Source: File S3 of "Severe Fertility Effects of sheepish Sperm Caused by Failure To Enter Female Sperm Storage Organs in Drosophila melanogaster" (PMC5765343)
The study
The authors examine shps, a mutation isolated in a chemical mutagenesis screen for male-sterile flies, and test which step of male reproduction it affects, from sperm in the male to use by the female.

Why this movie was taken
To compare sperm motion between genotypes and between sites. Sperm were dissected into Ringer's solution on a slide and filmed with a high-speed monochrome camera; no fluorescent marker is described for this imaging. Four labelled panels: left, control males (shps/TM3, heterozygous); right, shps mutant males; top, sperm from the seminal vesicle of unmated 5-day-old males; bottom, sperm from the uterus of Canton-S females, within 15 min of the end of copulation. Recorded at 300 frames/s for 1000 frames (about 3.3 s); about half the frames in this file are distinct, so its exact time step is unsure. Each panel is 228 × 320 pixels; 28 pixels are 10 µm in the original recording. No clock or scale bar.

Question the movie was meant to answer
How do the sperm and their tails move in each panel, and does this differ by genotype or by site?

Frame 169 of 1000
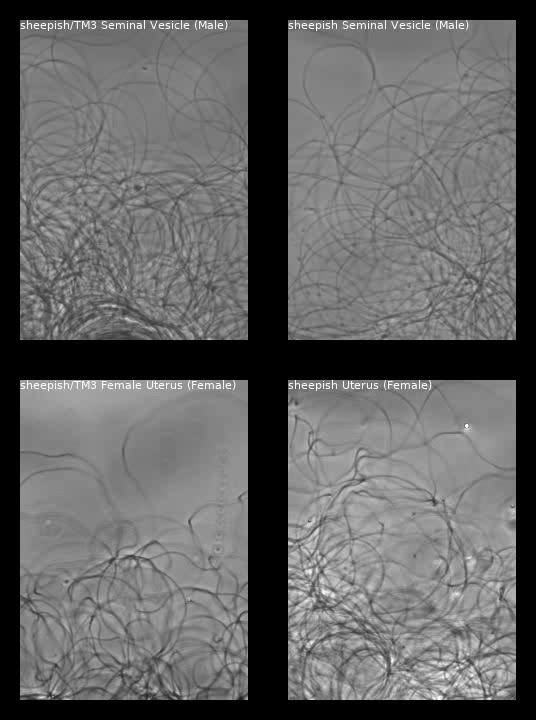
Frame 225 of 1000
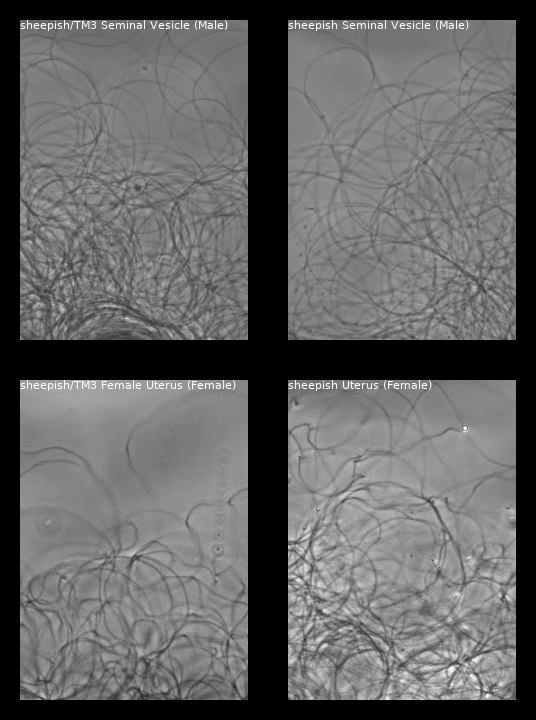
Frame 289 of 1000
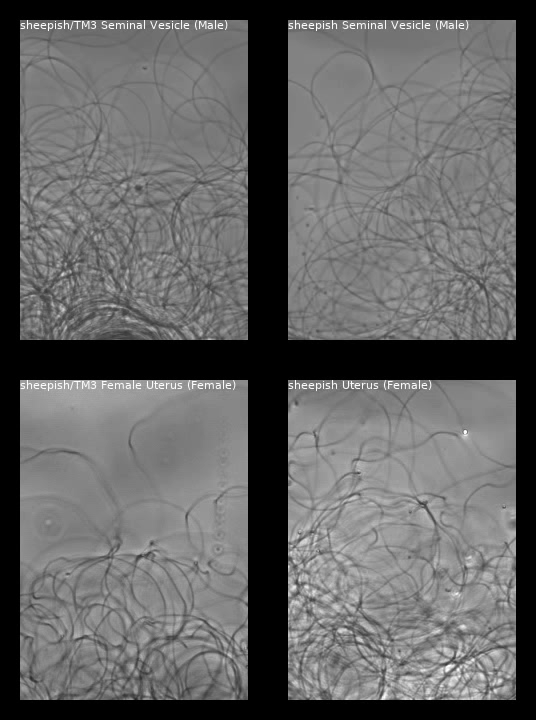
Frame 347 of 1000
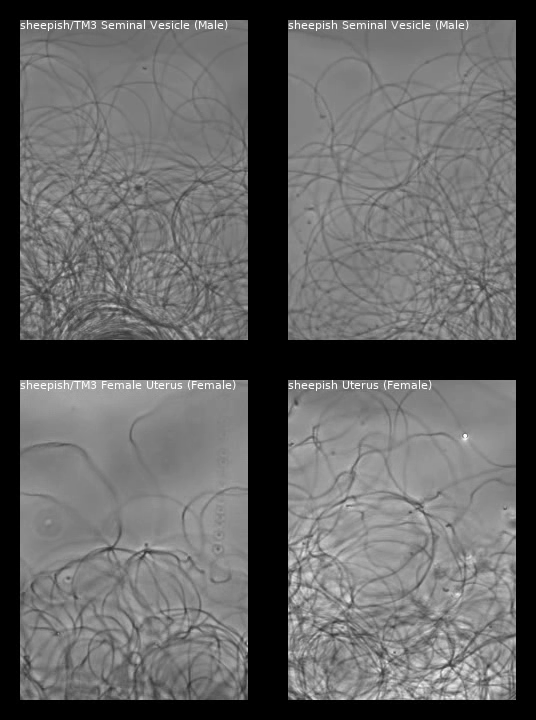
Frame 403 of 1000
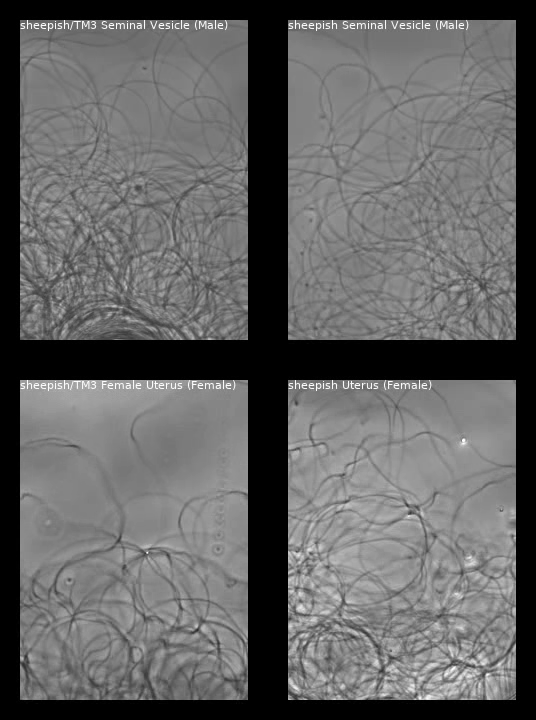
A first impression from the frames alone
The junction between mutant tails migrates one way across the ring for most of the movie. The notes treat the junction as held in place until a slip of 7–8 µm near frames 709–763. Across the close-ups it moves toward the opposite shoulder in almost every interval from frame 169. I estimate about 25 µm by frame 770, or roughly 10–15 µm/s at the stated rate, while several tails stay gathered there. A passive tangle should wander or unravel. Steady one-way travel suggests that tails sliding through the contact walk it along, or that one side of the bundle pulls harder. It could be a simple readout of net thrust in tangled sperm, which the notes say cannot be judged. Identity of the junction across rearrangements is inferred.

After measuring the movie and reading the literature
Sperm-tail junction is carried along with its arch
In the one mutant-uterus field filmed, a knot of sperm tails moves about 24 µm to the left, but until frame 700 both ends of the arch it sits on move left with it, so the knot is carried by the arch and does not cross it.

Fly sperm are very long, and in saline the dissected mass forms arches and crossings. The first reader saw one crossing in the mutant-uterus panel travel steadily over a large ring and proposed that sliding tails walk it along, or that one side pulls harder. Two limits come first: there is one junction in one field, and neither the driving force nor sliding of single tails through the junction could be tested.

The travel is real. The junction moves 68 px (24 µm) left from file frame 169 to 829, about 11 µm/s, and an independent patch correlation finds it leftward in 15 of 16 steps. Beat frequencies computed at 300 file frames/s match the published table, supporting the time scale. Four attached specks stay within 0.5 px, so the stage did not drift.

The travel is not across the ring, at least to frame 700. The opposite, left shoulder moves left at 9.1 px per 100 frames and the junction at 8.6; the gap between them holds at 72.4 ± 3.3 px. The right limb also moves left, in 15 of 16 steps. After frame 700 the junction does close on the left shoulder, by about 15 px by frame 769, but this coincides with two neighbouring crossings zipping together, so one continuous junction across that episode is inferred.

Several measurements argue against a simple bulk drift. Patches 30 px to the right of the junction mostly move right (3 of 16 steps left), those 40 px to the left agree in only 10 of 16 steps, and over the panel 1094 of 1733 accepted patch-steps go left. The bead moves at about a quarter of the junction's x speed, and the right limb gains about 14 px on the junction. The claim is therefore narrow: this arch and its junction move as a local unit. Shoulder and limb tracks were guided by eye.

Two of two control-uterus features chosen by eye stayed put, and one mutant seminal-vesicle streak moved 111 px. With one field per condition, nothing follows about genotype. Junction speed did not follow left-right beat activity (r = 0.16, null SD 0.30), a weak test.

The best reading is an entangled arch carried or drawn leftward with its crossing on it. The paper acknowledges motion 'en masse' as part of its intensity index without describing it. Clustering and collective motion of sperm are known from models and earlier reports; what remains new is one measured path. Bulk motion of this kind would add to a brightness-change index (inferred; amount not measured).

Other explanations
1. Tails sliding through the contact walk the junction across the arch (first reader). Needs a shrinking gap to the left shoulder: none to frame 700 (slope +0.4 px/100 frames); 15 px of shrinkage afterwards, during re-zipping. About 7% for the whole path. Sliding of tails through a junction that stays put on the arch is not tested; rightward motion just right of the junction would be compatible with it.
2. One side pulls harder. Detrended speed against left-minus-right activity r = 0.16, shift-null SD 0.30: weak test, no support. As the driver of the whole arch it stays open, about 20%.
3. Stage drift. Excluded: 4 of 4 specks within 0.5 px.
4. Fluid flow in the drop. The bead drifts left and down but at about a quarter of the x speed, and it may touch tails. About 25% as main driver.
5. Successive crossings mistaken for one. Supported for 705-749 and by tracker capture; about 30% that the later junction is not the earlier one.
6. Genotype effect. Not testable: n = 1 field each.

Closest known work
Nearest opened: PMC5908526 (passages): simulated sperm suspensions form clusters that stay intact, attract and merge, or swirl; it also cites observed vortices, trains and swirling. Same: collective motion of sperm from flagellar beating. Differs: model, free swimmers, no junction in a dissected mass of long fly sperm.
PMC10786823 (passages): WDY fly sperm beat without propelling; heads tracked, entangled tails left out of beat counts.
PMC3098850 (passages): fly sperm swim tail-first in the female tract and beat faster from the uterus; single sperm.
PMC10523214 (passages): entangled worm blobs that pull and move together; other organism and scale.
PMC5095218 (not opened, abstract opening): self-driven flow of concentrated semen in a ring channel.
Left as new: only the measured path of one junction and arch in dissected fly sperm.

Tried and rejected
Free dynamic-programming ridge trace of the limb jumped to other tails and was replaced by a guided corridor, then checked by patch correlation. The left-hub trace jumps near frame 480 and is not used; the left shoulder was tracked instead. My earlier wording that the left two-thirds of the panel slides together is narrowed: patch steps there are mostly, not all, leftward, and patches beside the junction disagree. Unguided junction tracking was captured by a neighbouring crossing. Speed against beat activity: nothing above the null. The 3.5 Hz spectral peak is a filter-edge effect and was not used. Panel means differ (-3.33 px/100 frames in mutant uterus; +0.20, +0.75, +1.13 elsewhere), but with one field each no genotype claim is made.

